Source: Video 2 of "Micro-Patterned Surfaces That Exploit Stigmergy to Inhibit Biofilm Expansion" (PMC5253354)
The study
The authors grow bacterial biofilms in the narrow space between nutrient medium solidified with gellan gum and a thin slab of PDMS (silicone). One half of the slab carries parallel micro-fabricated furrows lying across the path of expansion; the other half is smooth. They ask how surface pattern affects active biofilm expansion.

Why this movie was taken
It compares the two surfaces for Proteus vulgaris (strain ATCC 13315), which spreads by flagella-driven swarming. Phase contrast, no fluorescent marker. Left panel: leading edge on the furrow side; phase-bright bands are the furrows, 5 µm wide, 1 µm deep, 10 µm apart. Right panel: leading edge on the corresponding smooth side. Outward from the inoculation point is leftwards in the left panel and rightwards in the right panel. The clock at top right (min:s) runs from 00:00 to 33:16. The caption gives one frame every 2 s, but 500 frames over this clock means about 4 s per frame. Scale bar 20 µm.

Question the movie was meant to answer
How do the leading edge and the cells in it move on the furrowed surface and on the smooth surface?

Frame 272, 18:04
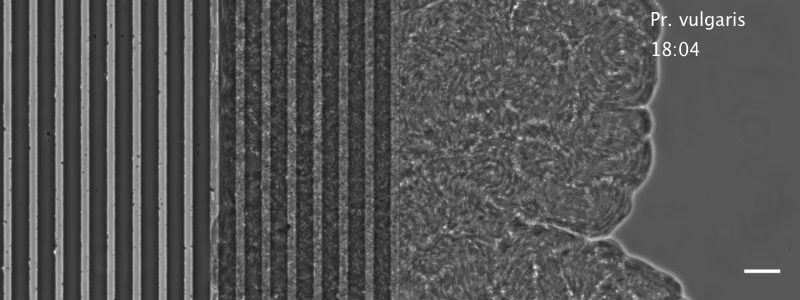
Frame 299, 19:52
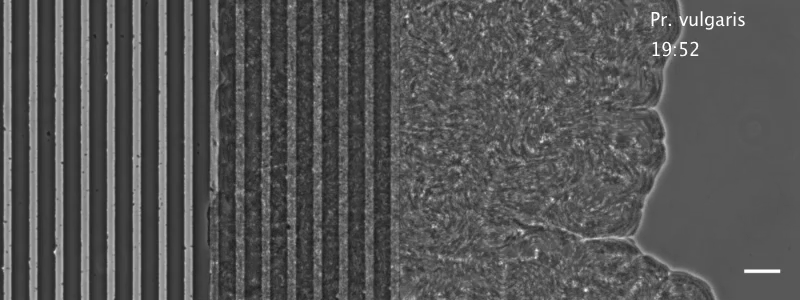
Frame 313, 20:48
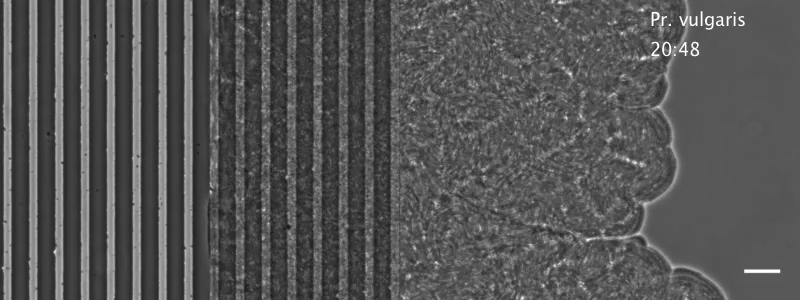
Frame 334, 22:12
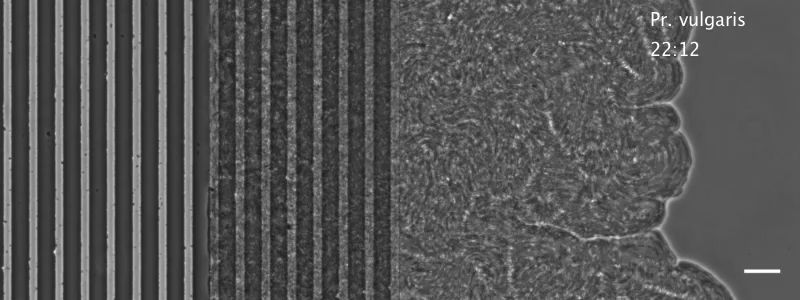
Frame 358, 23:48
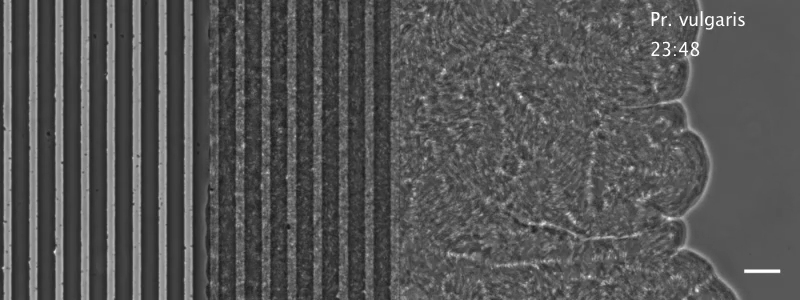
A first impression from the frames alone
A second cleft leaves a similar long-lived seam, so scarring may be general. Seen: from about 18:00 to about 30:24 a thin, nearly straight line runs inward from the upper cleft at almost the same height in most sampled frames. Its inner end stays near one place as the rim advances, although its visibility varies. The earlier notes treat only the deep cleft's seam as lasting. Inference: if two separate clefts leave stationary lines, lobe boundaries may regularly write lasting partitions behind a confined swarm, with smaller clefts leaving weaker ones that fade.

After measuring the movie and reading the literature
Three closing clefts leave fixed lines behind swarm
In one movie of a Proteus swarm squeezed under silicone, 3 of 10 tracked notches in its edge (the three that stayed longest at one height) left thin lines that stayed in place while cells kept moving around them; what the lines are made of is unknown.

Three things this claim needs could not be tested: the gel itself was not imaged, cells could not be followed across the line at 4 s per frame, and no other movie shows this species on a smooth surface. Everything below is from one field.

A Proteus swarm squeezed between gellan and smooth silicone advances as rounded lobes separated by clefts. The first reader saw a line running inward from the upper cleft. It is real. Averaging over 60 s blurs the moving cells and leaves a bright line with dark flanks. Its height stays within 2 pixels (1 µm) in 94-100% of windows, against 33-43% on average in control bands, and its inner end stays put while the cleft moves about 90 pixels (50 µm) outward. Bare gel shows nothing there beforehand, so it is not a scratch. It lies within about 3 pixels of where the cleft had been, and paths traced early still mark a ridge later (p=0.037 inner, 0.013 outer part). The reader's refutation conditions are not met.

Is it general? Only 3 of 10 tracked clefts left a trace: the deep, the upper and a third that opened at frame 363. The upper is borderline by the path test (p=0.052 and 0.028 on two random draws). Seven left none (p=0.16-0.97). The three kept their height while advancing and lasted 304-1352 s; the seven moved sideways and lasted at most 120 s. Depth does not divide them. This division was noticed afterwards, cannot separate staying in place from lifetime, and the seven paths are short. Four short fixed marks also persist, but their origin in clefts is inferred, and the nearest tracked clefts to two of them score null.

The 'weaker ones fade' idea is half right: shallower clefts leave weaker lines, but dimming is partial (27.8 to 7.6 at x 660, none at x 640) and the faintest marks endure. 'Partition' is not supported: alignment reaches only 2-4 µm from the line, partly because of the line itself, and orientation is no less coupled across it.

The cause is untested. Gel relief, uncarved or creased where lobes close, is my preferred guess; a trapped film of liquid or slime is a serious rival. Washing and profilometry, used for Myxococcus (PMC4881031), would decide.

The source paper does not mention the lines in the passages read or in figures 1, 4, 5, 6 and Supplementary Figure 1. Lasting phase-bright furrows under confined colonies are already known; what is left as new is a fixed line where two lobes of one flagellar swarm close.

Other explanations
1. Trapped liquid, air or slime/matrix strip between lobes rather than gel relief: same place and persistence expected, phase contrast cannot separate; about 30%.
2. File of jammed or non-moving cells: brightness is nearer to the rim halo than to cell texture, but not excluded; about 8%.
3. Line re-formed at shifting positions, or a comet tail moving with the rim: for, a few px of shift near the tip; against, 94-100% within 2 px versus 33-43% in control bands, and fixed inner end; about 3%.
4. Pre-existing scratch: for, a fixed spot near (615,135) shows that such defects exist; against, ridge 0.01-0.02 before arrival and the line bends with the cleft; about 2%.
5. Compression, duplicate frames or drift: no duplicated frames (minimum difference 3.2), drift under 2 px; about 2%.

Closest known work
PMC4881031 (opened, passages): Myxococcus xanthus between medium and coverslip, work that builds on the same Gloag furrow studies: stable phase-bright trails remain after washing, correspond to furrows by profilometry, and carry matrix. Same: lasting phase-bright marks under a confined colony. Different: gliding/twitching cells, and marks lie where cells travel. Left as new here: lines at the meeting place of two lobes of one flagellar swarm, with unknown material.
PMC5253354 (source, opened): P. aeruginosa furrows, cited from Gloag 2013a,b, which were not found in the search or opened.
PMC7823598 (opened, passages): B. subtilis macrocolony footprints on agar, different scale, no swarm clefts.
PMC3764213, PMC8857193, PMC6299137 (abstracts only): Dienes line between Proteus isolates, kin boundaries of swarms, UV-made interfaces in a Serratia swarm; none is a lobe boundary of one swarm.
Nothing closer appeared in the 10 searches, which match only titles and abstracts.

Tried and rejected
Two scripts failed on library errors and were re-run. Orientation correlation across the seams as a barrier test found no decoupling, but the line's own texture contaminates distances under 10 px. Cell tracking across the line not attempted, because texture decorrelates at 4 s. Late-frame path scores are partly circular, hence held-out tests. My first draft tested 5 clefts and said sideways sweep separates them; summed sideways motion overlaps (0.65, 0.95, 0.77 versus 0.84, 1.29), only net movement separates, chosen after the fact. The cleft finder misses notches near text and edges; the track at y 271 is a scale-bar mask artefact and was left out. Depth-lifetime law not fitted: only 3 marked clefts.

